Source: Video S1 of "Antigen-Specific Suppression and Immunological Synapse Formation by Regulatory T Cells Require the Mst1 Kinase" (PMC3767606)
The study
The authors compare wild-type and Mst1-/- mouse Treg cells, and naïve T cells, in suppression assays, in contacts with dendritic cells, and on artificial membranes that stand in for an antigen-presenting cell.

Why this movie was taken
It shows naïve T cells (OT-II, specific for an OVA peptide; apparently Mst1 wild type) as the comparison for the Treg movies. Live cells were put on a supported planar lipid bilayer carrying OVA peptide/I-Ab (pMHC), ICAM-1 and CD80. Four panels: upper left, DIC; upper right, pMHC (green, Alexa488, epi-illumination); lower left, interference reflection (IRM), where close contact with the bilayer normally looks dark; lower right, merge of pMHC (green) and ICAM-1-Cy3 (red, TIRF). The fluorescent labels are on bilayer molecules, not on the cells. 52 frames; the printed clock runs from 04:51 to 63:36, probably min:s (unit not stated), about 69 s per frame if evenly spaced. Scale bar 5 µm.

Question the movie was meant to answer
How do naïve T cells contact the bilayer, and how are pMHC and ICAM-1 distributed at the contact over time?

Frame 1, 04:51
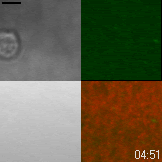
The bilayer here plays the antigen-presenting cell: its pMHC engages the OT-II T-cell receptor, its ICAM-1 engages the integrin LFA-1, and its CD80 engages CD28 (or CTLA-4, which is scarce on naïve cells). In other work on such bilayers, receptor triggering switches LFA-1 to a high-affinity state, the T cell spreads, and actin flow carries receptor-bound pMHC microclusters inward. A central pMHC cluster inside an ICAM-1 ring marks a stable synapse; a cell that breaks this symmetry and crawls forms a kinapse. Because the labelled ligands diffuse in the bilayer, local enrichment would report where the cell's receptors capture and move them. The experiment asks which pattern naïve cells make, as the reference for Treg cells; Mst1 is a kinase linked to LFA-1 regulation and T-cell adhesion.

At this moment the one T cell in view has not formed a detectable contact. It is round, about 7 µm across and partly outside the field, with no dark IRM footprint beneath it, so it is probably resting on or just above the bilayer. ICAM-1 is mottled but shows no ring or patch under the cell, and pMHC is nearly even. The faint pMHC speck lies far from the cell, so it is probably a bilayer aggregate, not a TCR microcluster.

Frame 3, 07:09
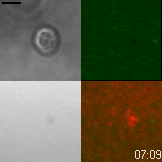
The T cell has made its first adhesive contact with the bilayer, and it is capturing ICAM-1 there without detectable pMHC. It covered about 5-6 µm between successive time points while the pMHC specks stayed in place, so the cell moved and the field did not. It is still round, so active crawling cannot be told from drifting over the surface. A faint IRM contact appeared at 06:00 under one side of the cell with no matching ICAM-1. By 07:09 a small contact, about 2 µm, lies beneath the cell, and an irregular ICAM-1 patch of 3-5 µm has gathered there.

Because ICAM-1 diffuses in the bilayer, this enrichment means receptors on the cell, most likely LFA-1, are binding and holding it. pMHC is not enriched and may be slightly depleted at this spot. Adhesion is therefore visible before any TCR cluster, although a few triggered receptors could go undetected in epi-illumination. The compact ICAM-1 patch is not yet a ring.

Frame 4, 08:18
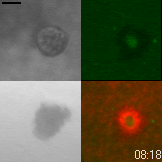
The T cell has spread on the bilayer and sorted its ligands into a bull's-eye, an immunological synapse pattern, within about 69 s. It has flattened, and its close contact has grown from about 2 to 10 µm, with an uneven, lobed edge that suggests actin-driven protrusion. pMHC now forms a central cluster of about 3 µm inside an ICAM-1 ring about 6 µm across. The ring's hole lies roughly where ICAM-1 first gathered, so adhesion has shifted outward from the initial contact site. Sorting is still incomplete: ICAM-1 enrichment in the hole is nearly half that in the ring.

TCR triggering probably activated more LFA-1 and drove inward actin flow that concentrated TCR-bound pMHC, though separate microclusters are not resolved. pMHC is dimmer around the cluster, consistent with inward capture or exclusion from the adhesive zone. The footprint extends beyond the ring, probably as a thin lamella with little bound ICAM-1. The ring is closed and nearly symmetric, favouring a synapse over a kinapse, but its stability is untested.

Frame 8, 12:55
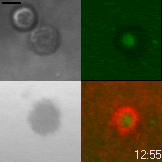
The T cell has stopped travelling and is consolidating its synapse. The ICAM-1 ring stays closed throughout and widens slightly to about 6.5-7 µm, while the central pMHC cluster grows to about 3.5 µm and gathers roughly twice as much ligand as at 08:18. ICAM-1 clears from the same centre, from nearly half of the ring's enrichment at 08:18 to a quarter or less from 10:36 on. The two ligands are therefore still being sorted, probably because actin flow keeps delivering bound pMHC from the periphery while LFA-1 bonds are held outside the centre.

The lobed footprint rounds up within the first 69 s, then stays about 9-10 µm across with small edge protrusions. Spreading has thus probably given way to roughly balanced extension and retraction around the rim. The footprint shifts about 1.5 µm, mostly early, and the pMHC cluster about 1 µm relative to the bilayer speck. This looks more like recentring over the contact than crawling, which strengthens the synapse reading over these 4.6 min.

A second, rounder cell arrives and touches the first. It makes only a faint IRM contact with no detectable ligand capture, and the first cell's synapse persists beside it.

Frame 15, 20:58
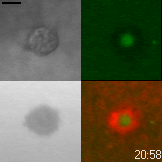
The T cell holds a stable synapse for another eight minutes, continuously remodelling its edge and adhesive ring around a nearly fixed centre. The pMHC cluster moves only about 0.4 µm, stays 3.5-4 µm wide and becomes rounder. Its captured ligand rises by about a fifth, almost all before 15:13, and then levels off. TCR-ligand accumulation has thus probably approached a plateau, though continued delivery balanced by loss or TCR internalisation would look the same.

Protrusions appear on different sides of the footprint and the ICAM-1 ring changes shape, without progressive travel. By 20:58, ICAM-1 concentrates on one side, where the footprint extends and a small protrusion shows in DIC. LFA-1 binding is probably strengthening there locally. This could begin symmetry breaking towards a kinapse, but the strong skew is new in the latest frame and the ring remains closed.

The second cell skirts the first and leaves, still round and without detectable ligand capture. Its passage does not disrupt the synapse.

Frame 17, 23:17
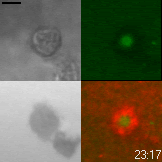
The T cell keeps its synapse, and the possible symmetry breaking of 20:58 has reversed without becoming a kinapse. By 22:08 the side protrusion and its strong ICAM-1 skew have faded, with more ICAM-1 now opposite. By 23:17 ICAM-1 forms a closed but patchy ring about 7-8 µm across. LFA-1 adhesion is therefore being redistributed around the contact, probably as actin protrusions extend and retract in turn. The footprint likewise elongates along one axis, then another, while the pMHC cluster stays about 3.5 µm wide and moves less than 0.1 µm relative to the nearby bilayer speck. This supports a stable centre with a dynamic adhesive rim.

Another cell appears at 23:17, beside the synapse, with an irregular, dark IRM contact. Whether it is the earlier passer-by cannot be told. It shows no pMHC cluster, and a faint ICAM-1 patch near its edge barely exceeds the background mottling, so it is probably making close contact before strong ligand capture, or crawling past. pMHC is nevertheless dimmer beneath it, so close contact alone can thin out pMHC here. The dim zone around the T cell's own cluster may therefore owe as much to exclusion as to inward capture.

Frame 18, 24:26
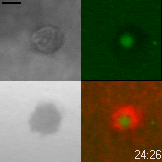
The T cell keeps its synapse but shifts adhesion to one side again, while its pMHC cluster stays put at about 3.5 µm wide. The footprint has pulled back by 1.5-2 µm on the side nearest the passing cell and extended slightly on another, leaving a more compact, angular contact about 9 µm across. ICAM-1 follows: the separate patch on the retracting side is gone, and a broad, bright arc now covers the opposite and adjacent sides. The ring is thin near the retracted edge but not clearly open, so LFA-1 bonds are probably being released there and formed or gathered where protrusion is favoured. The cell body leans the same way by about 0.5 µm, leaving the cluster off-centre. A similar skew reversed earlier, so one time point does not establish a kinapse.

The neighbour has left the field within 69 s, leaving no captured ligand. Its close contact was therefore transient, and whether it crawled away or detached was not captured.

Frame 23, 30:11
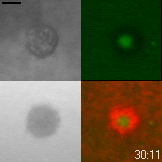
The T cell resolves its second adhesive skew by re-centring around the pMHC cluster, though not in one step, and again without becoming a kinapse. ICAM-1 first stays on one side, closes into a nearly even ring by 26:44, thins on one flank again at 27:53, and fills in once more by 29:02. At 30:11 it forms a closed, scalloped ring about 7 µm across. LFA-1 bonds are therefore probably being lost and re-formed around the rim within about a minute. Pointed protrusions of the footprint appear on opposite sides at 26:44 and 27:53, then retract; by 30:11 the contact is nearly round, still about 9 µm wide. At 27:53 the protruding flank is the ICAM-1-poor one, so local actin pushing can run ahead of adhesion.

The cluster, about 3.5 µm wide, stays within about 0.1-0.2 µm of one place relative to the bilayer speck, while the footprint moves about 0.7 µm nearer to being centred on it. The surrounding pMHC-dim zone also becomes more concentric, favouring ongoing exclusion or capture beneath the cell over a fixed depleted patch. A fixed cluster may mean that held TCRs anchor the cell, but pMHC already deposited or immobilised on the bilayer would look the same: in the companion movie of a wild-type Treg cell, a pMHC patch stays put after the cell has moved away. The synapse has now lasted about 22 minutes.

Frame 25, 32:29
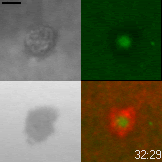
The T cell has left its brief near-symmetric state and is remodelling the rim again, while the synapse core holds. By 31:20 a rounded lobe extends about 1 µm from one side of the close contact. It retracts within the next 69 s, as a broader corner pushes out beside it and a thin, weakly attached tip appears on the opposite side. Between them, the edge facing the bilayer speck pulls in by about 1-1.5 µm. These quick reversals fit competing local actin protrusions more than one lasting leading edge.

The ICAM-1 ring narrows slightly and becomes angular, with its brightest corner beneath the new footprint corner, a second, weaker point roughly opposite, and thinner ICAM-1 beside the retracted edge. LFA-1 bonds are probably being lost or moved there, but the ring stays closed and the bright points nearly balance, so adhesion is uneven without a clear one-sided skew. The overall dimming is harder to interpret, because the bilayer background dims too.

The pMHC cluster stays about 3.5-4 µm wide and fixed relative to the speck, so the core is unaffected and the cell is not crawling.

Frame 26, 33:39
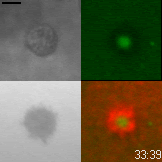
The T cell rounds up its contact and evens out its adhesive ring within about 70 s, around an unchanged synapse core. The corner protrusion has pulled back by about 1 µm and the indented edge facing the bilayer speck has partly respread, making the footprint almost round, about 9 µm across. Fine points now fringe it, including a short spike on a slightly different side from the earlier weakly attached tip, so actin is probably still probing locally while the larger competing protrusions have subsided.

ICAM-1 fills in around the previously thin sides, forming a thick, scalloped ring about 7 µm wide, which suggests LFA-1 bonds have re-formed there. A notch remains facing the speck although close contact has returned, so adhesion may lag behind spreading. The overall brightening is partly shared by the bilayer background.

The pMHC cluster is unchanged in width and position relative to the speck, supporting repeated rim remodelling around a fixed centre, not a progressive kinapse.

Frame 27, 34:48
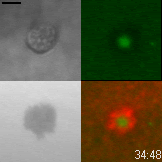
The T cell breaks its brief symmetry again: its contact retracts on one flank, roughly at right angles to the direction of the bilayer speck, and shifts about 1 µm the opposite way. The retracting edge pulls in by 1-1.5 µm on either side of a short stub, while the opposite margin advances by about 0.5-1 µm. The cell body leans the same way by nearly 1 µm. The stub lies near the earlier spike and is probably membrane still held by residual adhesion, though a new protrusion would look similar.

ICAM-1 dims beside the retracted edge but stays bright in patches elsewhere, and the notch facing the speck has filled. LFA-1 bonds are probably being lost on the one flank and kept or re-formed on the others; the late filling of the notch fits adhesion lagging behind spreading.

The pMHC cluster keeps its width and position, so it now sits off-centre. The surrounding pMHC-dim zone shifts with the footprint, again favouring exclusion or capture beneath the cell. This new skew is still mild and is not yet crawling.

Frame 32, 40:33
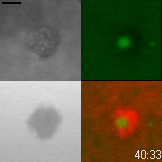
The T cell lets the skew of 34:48 deepen, then relaxes it, and finally breaks its adhesive ring open on another side while the synapse core stays fixed. At 35:57 the stub is no longer distinct and the footprint is smooth, but the retracted flank has not come back and ICAM-1 there has fallen to about 30% of its strongest side. By 37:06 that flank has respread by 1-1.5 µm and ICAM-1 again encircles the cluster, so this skew reverses too. The close contact then changes shape repeatedly, and a gap reopens on much the same flank by 39:24.

By 40:33 the gap has moved to the side away from the bilayer speck: ICAM-1 forms a thick crescent toward the speck and is about 15% as enriched at the gap, the clearest ring opening so far. The footprint has shifted about 1 µm toward the speck since 34:48, and the pMHC-dim zone has moved with it. Close contact still extends about 1.5-2 µm beyond the cluster on the ICAM-1-poor side, so LFA-1 bonds have probably been lost there before the membrane fully withdraws.

The pMHC cluster remains about 3.5 µm wide and fixed relative to the speck. The crescent resembles a kinapse, but its direction is new in the latest time point and the core has not travelled.

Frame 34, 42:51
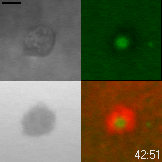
The T cell closes most of the gap in its adhesive ring within about two minutes, so the clearest opening so far reverses without becoming a kinapse. By 41:42 the ICAM-1 crescent no longer mainly faces the bilayer speck: its brightest part has shifted to an adjacent side, while dimmer ICAM-1 reappears on the side that had lost it. By 42:51 that side is well filled, leaving a thick horseshoe about 7.5 µm across that is thinnest on a different flank.

Relative to the speck, the footprint retracts by about 1 µm on the near edge and advances similarly on the far edge, removing the earlier notch. Renewed actin protrusion there probably allowed LFA-1 to rebind ICAM-1, although lateral redistribution of existing bonds would look similar. The pMHC-dim zone again moves with the footprint.

The pMHC cluster keeps its distance from the speck and is still about 3.5 µm wide, so rim turnover and core anchorage remain separable.

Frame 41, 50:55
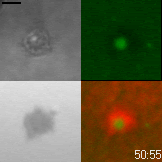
The T cell keeps its synapse core fixed while its contact changes from a mostly filled disc to a smaller star, and its adhesive ring opens as it contracts. Until 48:37 the rim repeats its earlier cycle: ICAM-1 turns angular at 44:01, closes into a ring by 45:10 and forms opposing lobes at 46:19. At 47:28 and 48:37 it is thinner on one flank, although by 48:37 the footprint is nearly round. LFA-1 bonds are thus probably still turning over.

By 49:46 one edge has pulled in beside a thin extension, and on the opposite flank the membrane has withdrawn about 1 µm and ICAM-1 has dropped to about a quarter of its strongest side. At 50:55 that extension has withdrawn and another thin tip stands beside its former place, several edges are concave between points, and the main footprint is about 8 µm across. The ICAM-1 gap persists. The cell body is also narrower and spiky. Net retraction between residual adhesions, probably from actomyosin pull or weaker protrusion, would explain this; new probing protrusions could form similar points. An ICAM-1 tail follows one point away from the bilayer speck, so adhesion probably holds at least that corner.

The pMHC cluster stays about 3.5-4 µm wide and fixed relative to the speck, so this is not crawling. Whether the contraction lasts is untested.

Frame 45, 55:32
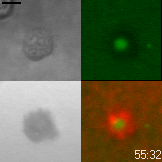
The T cell reverses its contraction within about two minutes, so the star shape was a passing retraction and not the start of detachment. At 52:04 the footprint is still a five-pointed star, and the ICAM-1 ring is broken, with an arc toward the bilayer speck, a patch opposite and little between them on one flank. By 53:14 the membrane has respread between the points and ICAM-1 has largely refilled the ring. Renewed actin protrusion has probably let LFA-1 rebind there.

Respreading is uneven. One corner leads at 54:23, then a blunt lobe on another side at 55:32, when the footprint reaches about 9 µm. The pMHC-dim zone reaches into this lobe but ICAM-1 is sparse there, again suggesting that adhesion lags close contact.

The pMHC cluster stays about 3.5 µm wide and fixed relative to the speck, so the core survives even marked rim retraction. Another rounded cell enters the field, with no detectable contact or ligand capture in its visible part.

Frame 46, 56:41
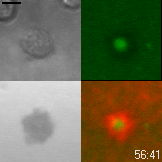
The T cell withdraws the lobe it had just extended and closes its adhesive ring, so the latest skew also fades within about 69 s. The lobe on the side nearer the bilayer speck, where ICAM-1 was sparse, pulls back by about 1-1.5 µm. LFA-1 bonds were probably too few there to hold it against retraction. On that flank ICAM-1 now extends to the shortened edge, and the ring is continuous but kite-shaped, with points that suggest stronger local adhesion. Part of its brightening is shared with the bilayer background.

A new corner of close contact has grown on the far side, again with little ICAM-1, which fits adhesion lagging membrane spreading. The pMHC cluster stays about 3.5 µm wide and fixed relative to the speck. The ICAM-1-free hole over it has become small and shallow, however, with the core now reaching about half of the ring's enrichment. ICAM-1 is therefore probably creeping back toward the pMHC zone as segregation loosens, although slight defocus would also fill the hole.

The rounded neighbour has moved farther into the field above a faint IRM smudge, possibly a first contact, and another cell appears at the edge. Neither shows detectable ligand capture.

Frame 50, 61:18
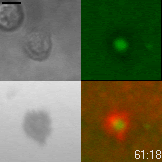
The T cell loses its symmetric adhesion again, this time while its close contact narrows, but the pMHC core stays in place. At 57:50 the ICAM-1-poor corner has gone and the footprint is a smooth oval. ICAM-1 is slightly stronger toward the bilayer speck, then forms a nearly even ring at 58:59. By 60:08 it has shifted to the opposite side, leaving the ring thin facing the speck.

This skew persists at 61:18 with a narrow ICAM-1 tail on an adjacent flank. The tail appears first, and the footprint then tapers to a point over it, so LFA-1 bonds are probably holding that corner as neighbouring edges retract. The footprint narrows to about 8 µm, but the pMHC cluster remains about 3.5 µm wide and does not travel. Earlier skews reversed, so this is not yet a kinapse. ICAM-1 stays high over the pMHC core, at half of the ring's enrichment or more, so the two zones remain less cleanly separated than earlier, with some blur possible.

The rounded neighbour moves inward with its faint IRM smudge, supporting a small, mobile contact, still without detectable ligand capture.

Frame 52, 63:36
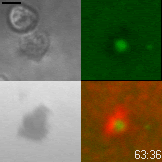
The T cell does not recover its even ring: the adhesive skew that began at 60:08 continues and deepens as the movie ends, with its pMHC core still in place. By 62:27 the ICAM-1 tail and tapered point have gone and the ring is traceable all round, but the side facing the bilayer speck still has only about 40% of the strongest side's ICAM-1. By 63:36 ICAM-1 forms a two-armed crescent on the side away from the speck and has fallen to about a quarter facing it, where a narrow margin of close contact remains. The arms follow two newly extended corners of the footprint, so LFA-1 adhesion probably supports those corners while bonds are lost opposite.

The pMHC cluster, about 3.5 µm wide, keeps its distance from the speck but now lies off-centre. The core has therefore lasted about 55 minutes despite repeated rim remodelling. This favours a long-lived synapse, but the skew has now pointed away from the speck for four time points, about 3.5 min, and whether it would reverse or become a kinapse is unknown.

The neighbour now abuts this cell, its faint IRM contact moving with it and capturing no detectable ligand.

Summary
One naïve T cell built a synapse on the bilayer and kept it for about 55 minutes. It was round, without detectable contact, at 04:51. By 07:09 it held a small contact that gathered ICAM-1 without detectable pMHC enrichment. By 08:18 it had spread and sorted its ligands: a pMHC cluster, presumably TCR-bound, inside an ICAM-1 ring, presumably LFA-1-bound. By 12:55 the cluster had roughly doubled its ligand and reached about 3.5 µm, and ICAM-1 had cleared from it. Ligand gain had nearly levelled off by 15:13. The cluster crept about 1.5 µm relative to a nearby bilayer speck until about 25:35, then stayed fixed to about 0.1 µm.

The rim kept changing. ICAM-1 skewed and refilled repeatedly (20:58 to 37:06), opened most clearly at 40:33 and mostly closed by 42:51. It opened again as the footprint shrank to a star (49:46 to 52:04), and had largely refilled by 53:14 as the cell respread. From about 52 min ICAM-1 crept back over the pMHC core, and a last skew deepened from 60:08 to 63:36. Competing actin protrusion and retraction, with LFA-1 bonds breaking and re-forming, probably drove the rim changes. Actin and LFA-1 were not imaged.

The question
The movie answers the question clearly for one cell, but only partly for naïve T cells in general. This cell adhered, spread to about 9-10 µm and formed a central pMHC cluster within an ICAM-1 ring (08:18, 12:55). The pMHC stayed compact and in place, while ICAM-1 alternated between rings (30:11, 45:10, 56:41), skews (20:58) and crescents (40:33, 63:36). No opening led to crawling, so the contact was a long-lived synapse with an unstable rim, not a sustained kinapse. The last opening has no follow-up. Other work on naïve wild-type OT-II cells on similar bilayers reports this pattern, and its loss without Mst1 (PMC5376635). Passing cells here captured little or no ligand, so how typical this cell was in this experiment remains unknown. The movie alone gives no comparison with Treg cells. In the companion movies, one wild-type Treg cell crawled off its pMHC patch within minutes, and one Mst1-/- Treg cell kept a small contact with intermittent ICAM-1 and no clear pMHC cluster.

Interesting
1. The synapse core and adhesive rim are uncoupled. The rim broke symmetry repeatedly, yet the pMHC cluster stayed put. The core may anchor the cell, or rim forces may never align long enough for crawling. The cluster may also be partly an immobile deposit, since the Treg cell's patch stayed on the bilayer after the cell left, and helper T cells can leave TCR-bearing vesicles on such bilayers (PMC6748831). Naïve T cells on immobile anti-CD3 and ICAM-1 began to polarise after about 10 minutes; actin foci, not integrin activation, kept them symmetric (PMC7049817). The uncoupling is clear in this cell; the cause is a guess. Image F-actin and TCR, bleach the core to test exchange, and block LFA-1 or actin foci after ring formation.

2. ICAM-1 enrichment sometimes lagged close contact (33:39, 55:32, 56:41), and late on it returned to the core. LFA-1 may need time to arrive or become activated beneath new protrusions, and segregation may loosen as the synapse ages. Confidence is moderate for the lag, because frames are about 69 s apart, and low to moderate for the return, because blur could contribute. Use faster TIRF with an LFA-1 activation reporter and focus lock, and compare Mst1-/- cells.

3. Several neighbours touched the bilayer without clear ligand capture, including one beside the synapse at 63:36. They might be less responsive or in contact too briefly. One thinned the pMHC beneath it without clustering it (23:17), so a pMHC-dim zone alone does not prove TCR capture. The difference is visible; confidence in either cause is low. Track many cells with calcium imaging, viability and TCR staining, and null-peptide controls.

